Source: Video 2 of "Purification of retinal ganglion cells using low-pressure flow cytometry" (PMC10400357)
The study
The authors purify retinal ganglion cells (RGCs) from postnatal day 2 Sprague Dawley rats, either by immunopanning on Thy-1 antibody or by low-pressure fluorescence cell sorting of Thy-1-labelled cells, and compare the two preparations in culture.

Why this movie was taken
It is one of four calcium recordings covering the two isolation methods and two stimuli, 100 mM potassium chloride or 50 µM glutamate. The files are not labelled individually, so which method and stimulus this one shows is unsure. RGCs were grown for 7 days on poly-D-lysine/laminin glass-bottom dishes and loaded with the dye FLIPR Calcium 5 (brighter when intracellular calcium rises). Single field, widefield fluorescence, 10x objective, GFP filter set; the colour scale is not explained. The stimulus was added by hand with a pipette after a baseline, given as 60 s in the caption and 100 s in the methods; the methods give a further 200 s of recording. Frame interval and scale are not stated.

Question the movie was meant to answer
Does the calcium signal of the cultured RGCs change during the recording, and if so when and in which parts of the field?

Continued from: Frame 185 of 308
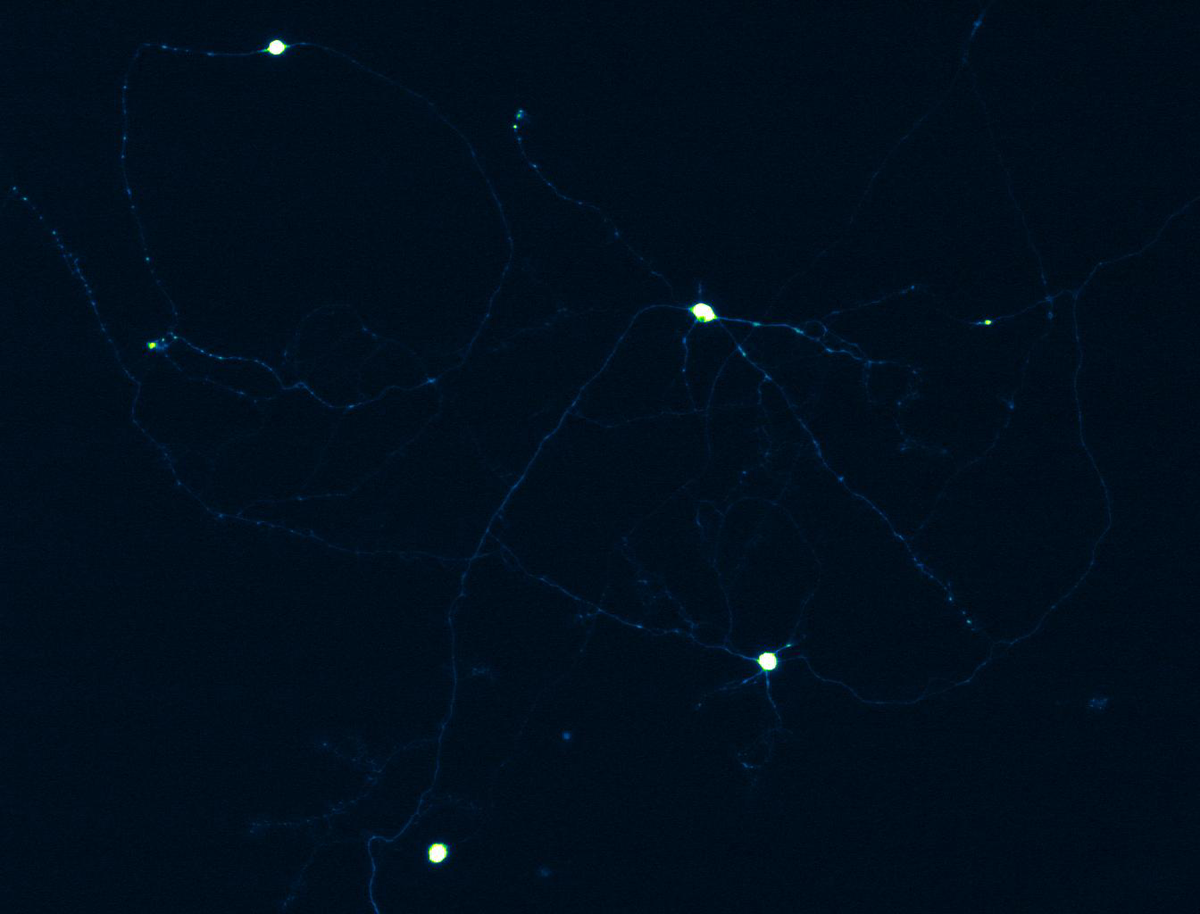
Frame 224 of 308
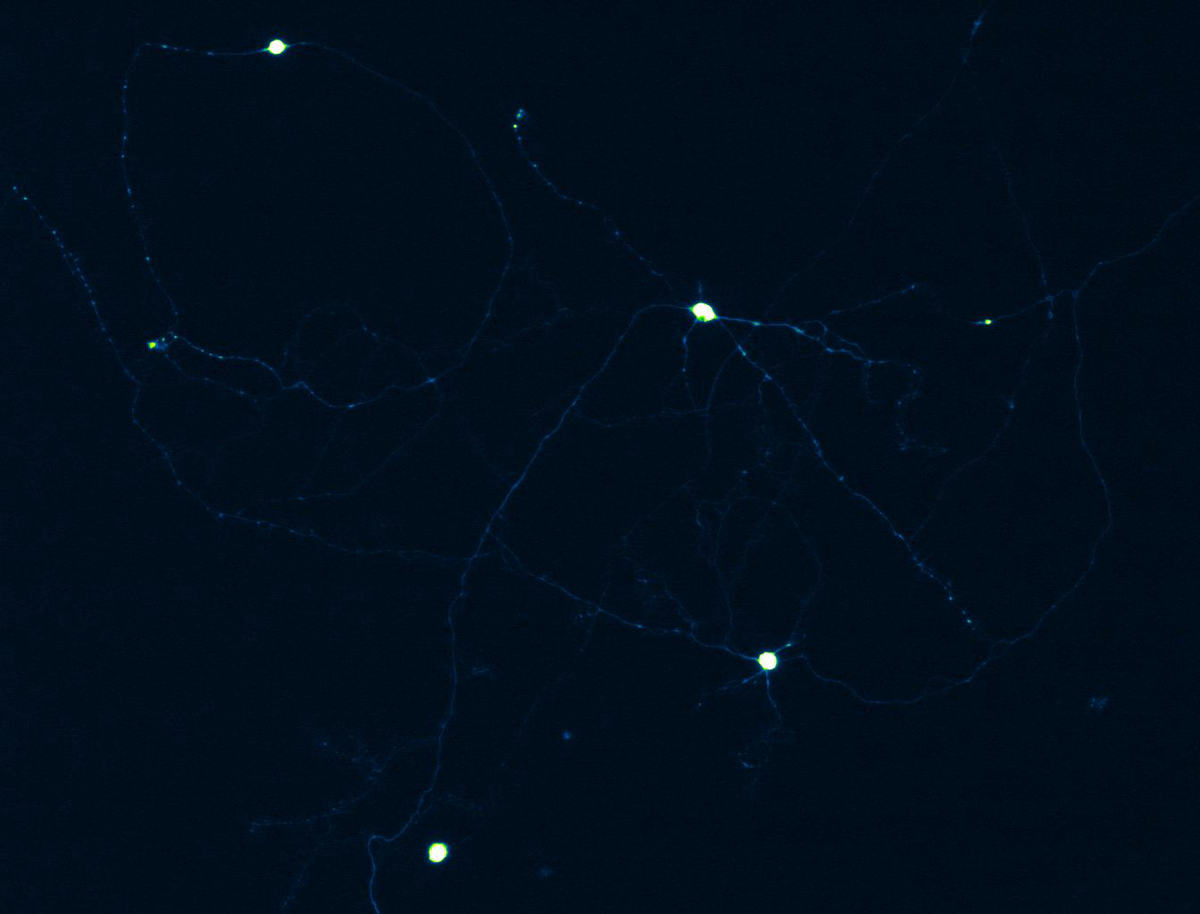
The responding neurons have settled at a reduced but still raised calcium level about 100 frames after the stimulus response began, and over this interval they change very little. The bipolar-shaped soma, steady and dimmer before the stimulus, is still near the top of the display, and its processes stop declining. The thicker beaded neurites hold their Calcium 5 signal, and one compact swelling slips by about a tenth. The lower neuron's fine loops stay nearly level, and the small remaining losses could be bleaching or focus.

A brief burst of spikes would probably have been cleared by now, so the persistence suggests that the stimulus is still present and that slow-inactivating channels or residual receptor current keep pace with the pumps and exchangers. Weakened extrusion could give the same plateau. The beads keep their spacing and neurites stay unbroken, so there is still no visible sign of calcium-driven degeneration.

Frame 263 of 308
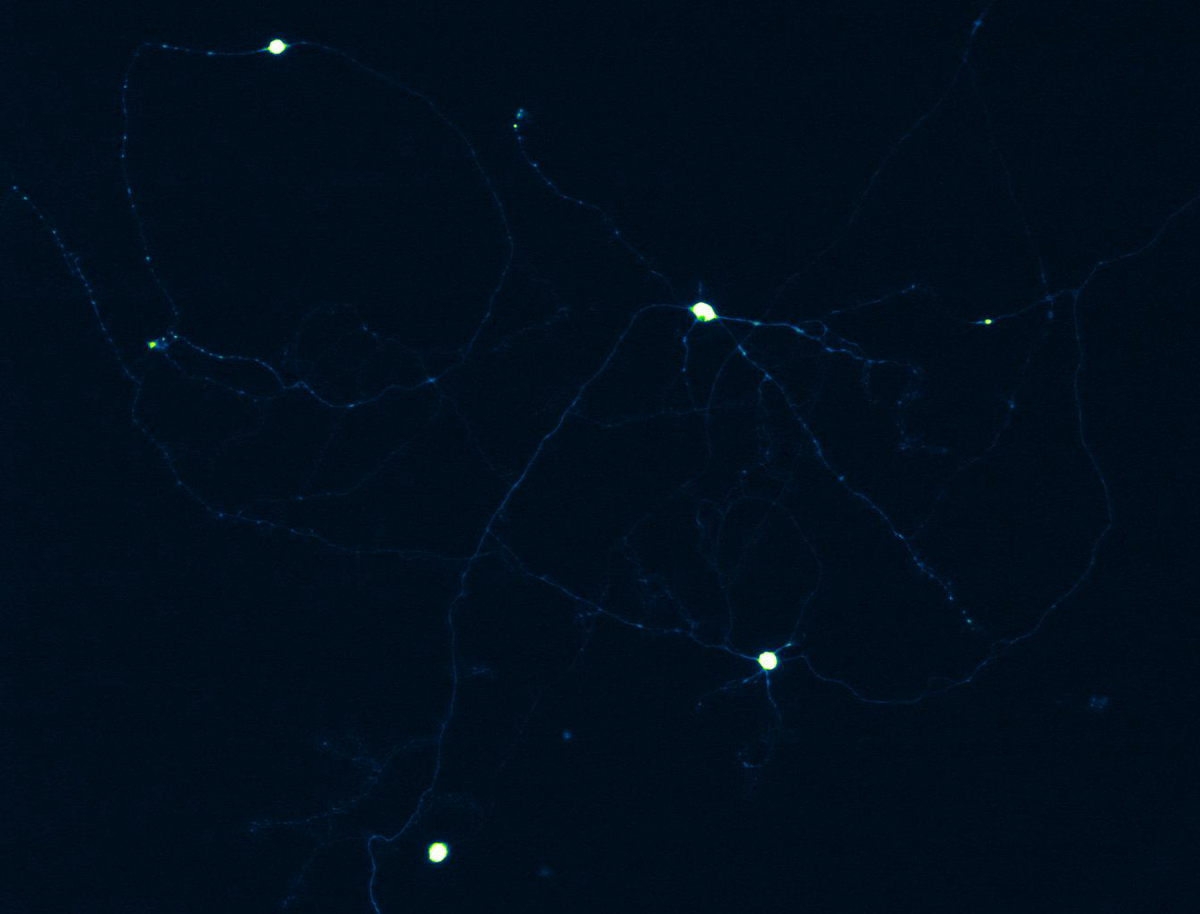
The responding neurons keep their calcium raised and nearly level, so the elevation has now lasted about 140 frames, probably around two minutes if the whole recording runs for roughly 300 s. The bipolar-shaped soma stays near the top of the display, and its processes, the beads and the compact swellings hold their Calcium 5 signal. The lower neuron's left process slips by less than a tenth while other branches stay level, a mixed change that fits slow clearance, bleaching or a small focus shift better than renewed entry.

Persistent depolarisation by potassium would explain this well. Glutamate could too: a purified culture should contain few glia to take it up, and NMDA receptors desensitise less completely than AMPA receptors. In cortical neurons, prolonged glutamate can cause a delayed collapse of calcium control, coinciding with loss of mitochondrial potential and about half an hour after exposure in one example (PMC9313431). The neurites show no such second rise, beading or breakage here, but two minutes would usually be too early to see it, and saturation could hide it in the somata.

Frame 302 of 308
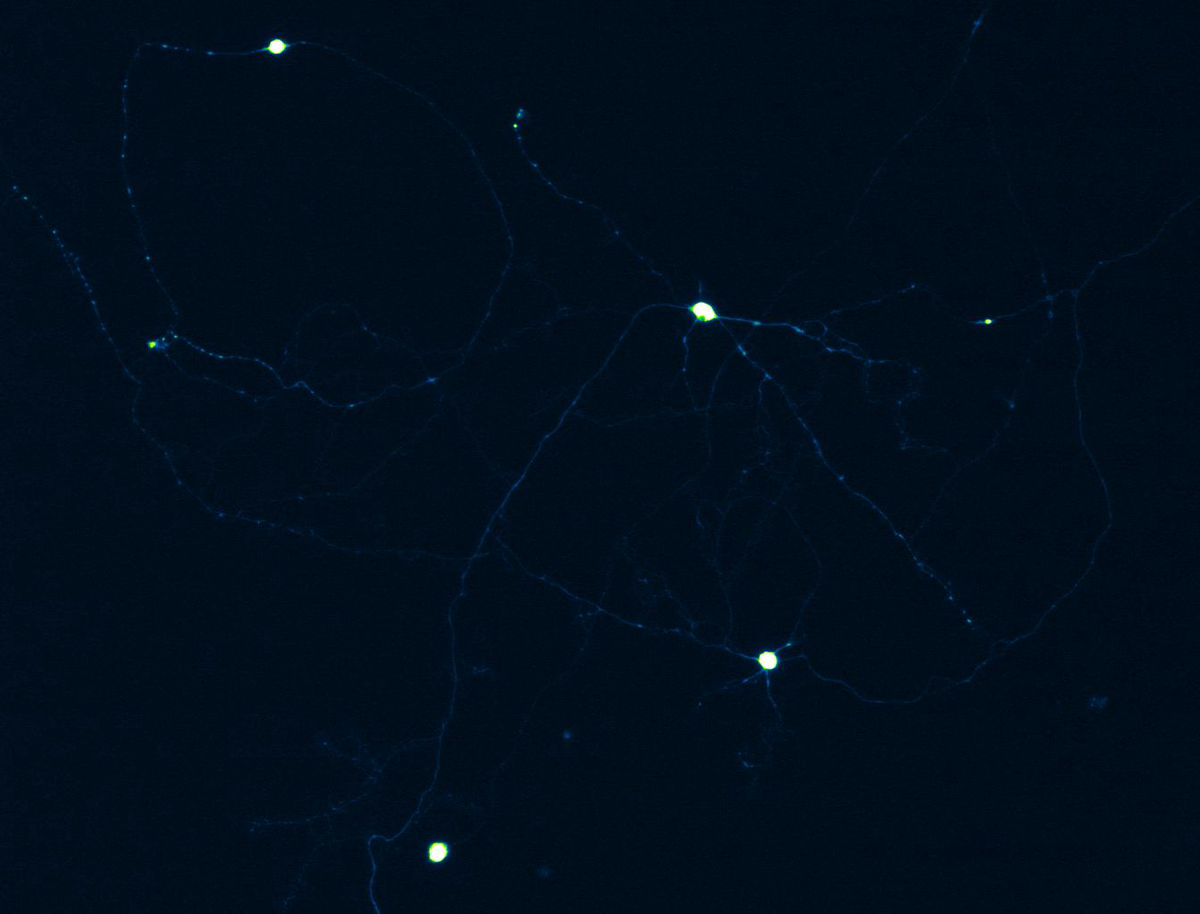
The responding neurons end the recording with calcium still raised and only partial recovery. The bipolar-shaped soma keeps about 60% of its peak rise and its processes 40 to 50%; the lower neuron's left process also keeps about half, and its curved process nearly 90%. These levels barely change over this interval, apart from a slow slip in the lower neuron's left process.

The movie therefore shows one field-wide rise, beginning at frame 120 and peaking by about 129, then a decline over roughly 60 frames to a lasting lower level. Without a visible washout, continuing entry probably still offsets extrusion, and the question of potassium or glutamate stays open.

The round cell never demonstrably responded. The central neuron had its own earlier rises, added at most a small one at the stimulus, and now sits near its frame 40 level in the soma margin, though field dimming at the stimulus makes that hard to read. The neurites remain continuous, so the sustained load has caused no visible fragmentation within this recording, although slower injury would be missed.

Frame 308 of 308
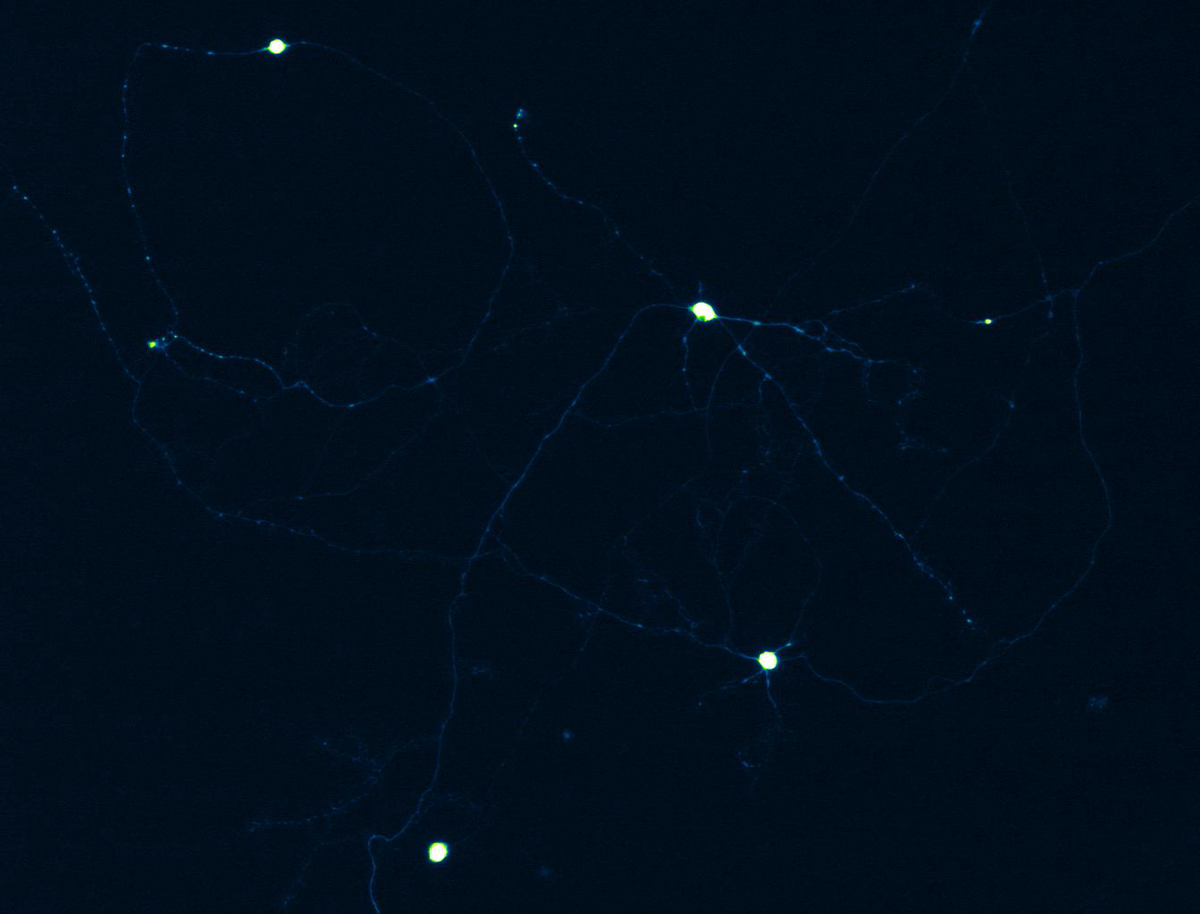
The neurons do not visibly change over these last six frames: calcium stays raised to the end in the cells that responded. The bipolar-shaped soma remains near the top of the display, and the beaded neurites and compact swellings keep their Calcium 5 signal, while the hair-thin branches only flicker at the noise limit.

The persistent elevation tells us that extrusion has only partly caught up with entry, as expected if the stimulus is still in the dish. The dye adds a caution: sensitive calcium dyes approach saturation at high calcium, so the true peak and the true recovery could both be larger than they look.

Overall, two of the four neurons, and neurites across the field whose somata cannot all be identified, carry calcium entry pathways that the probable stimulus engaged. The central neuron shows calcium entry through its own spontaneous rises, but a response to the stimulus is uncertain. The incomplete recovery shows little about the cells' ability to clear calcium once the stimulus is removed, because no washout is evident.

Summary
These retinal ganglion cells hold low resting calcium by balancing leak against extrusion, and admit more when depolarised or when glutamate receptors open. Before the stimulus, the central neuron was active alone: a brief transient peaked near frame 12, and a larger rise began at frame 42, through its arbor, soma and, weakly, its long process. A few thin neurites beyond its arbor then gained calcium slowly between frames 79 and 97. The field shifted from frame 117, probably as the stimulus was pipetted in. The lower neuron led the response at frame 120, the bipolar-shaped neuron followed at 121, and beaded neurites across the field joined. At about one frame per second, likely from the lengths of the companion recordings, this is near two minutes.

Signal rose along whole neurites without a visible front leaving the somata, so calcium probably entered through channels along the membrane. It peaked at frames 122 to 129, fell over about 60 frames, and stayed raised to 308. With no washout evident, continued entry probably offset extrusion. Neurites stayed continuous, and no repeated waves suggested network activity.

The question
Yes, calcium changes. The main rise starts at frames 120 to 121 and does not return to baseline. The clearest evidence is the bipolar-shaped soma and its processes, the lower neuron with its arbor, and beaded neurites above and below the central soma; compare frames 118, 127, 185 and 308. At the end the bipolar-shaped soma keeps about 60% of its peak rise and its processes 40 to 50%. Earlier, the central neuron alone rises at frames 6 to 13 and 42 to 48; compare frames 5, 12, 36 and 47. Its own response to the stimulus is small at most. The round cell shows none, though saturation could hide one.

The movie answers when and where for most neurites and two somata, but amplitude only partly, because of display saturation and because unresponsive structures dim by roughly a fifth to a third at the stimulus. It cannot identify the stimulus, the isolation method or the exact onset in seconds.

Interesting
1. The central neuron is spontaneously active, then barely responds. Its calcium may already have been high, with channels inactivated. Confidence is high for the two earlier rises, low for the weak response, because of saturation and dimming. Test with lower exposure, a calcium-insensitive reference dye, and tetrodotoxin before the stimulus.

2. The near half of the central neuron's long process brightens at the stimulus while the far half and its branches dim. A responding neurite may run alongside the near half, and the far dimming is no greater than in other unresponsive neurites. Confidence is high for the difference, moderate for the cause. Test by labelling single cells and staining for ankyrin-G and MAP2.

3. Recovery differs between processes: the lower neuron's curved process keeps nearly 90% of its rise, but its left process and the bipolar-shaped neuron's processes only 40 to 50%. Local pumps, channels or mitochondria could differ. Confidence is moderate, since focus and dye response also vary. Test with ratiometric imaging, mitochondrial markers and channel blockers.

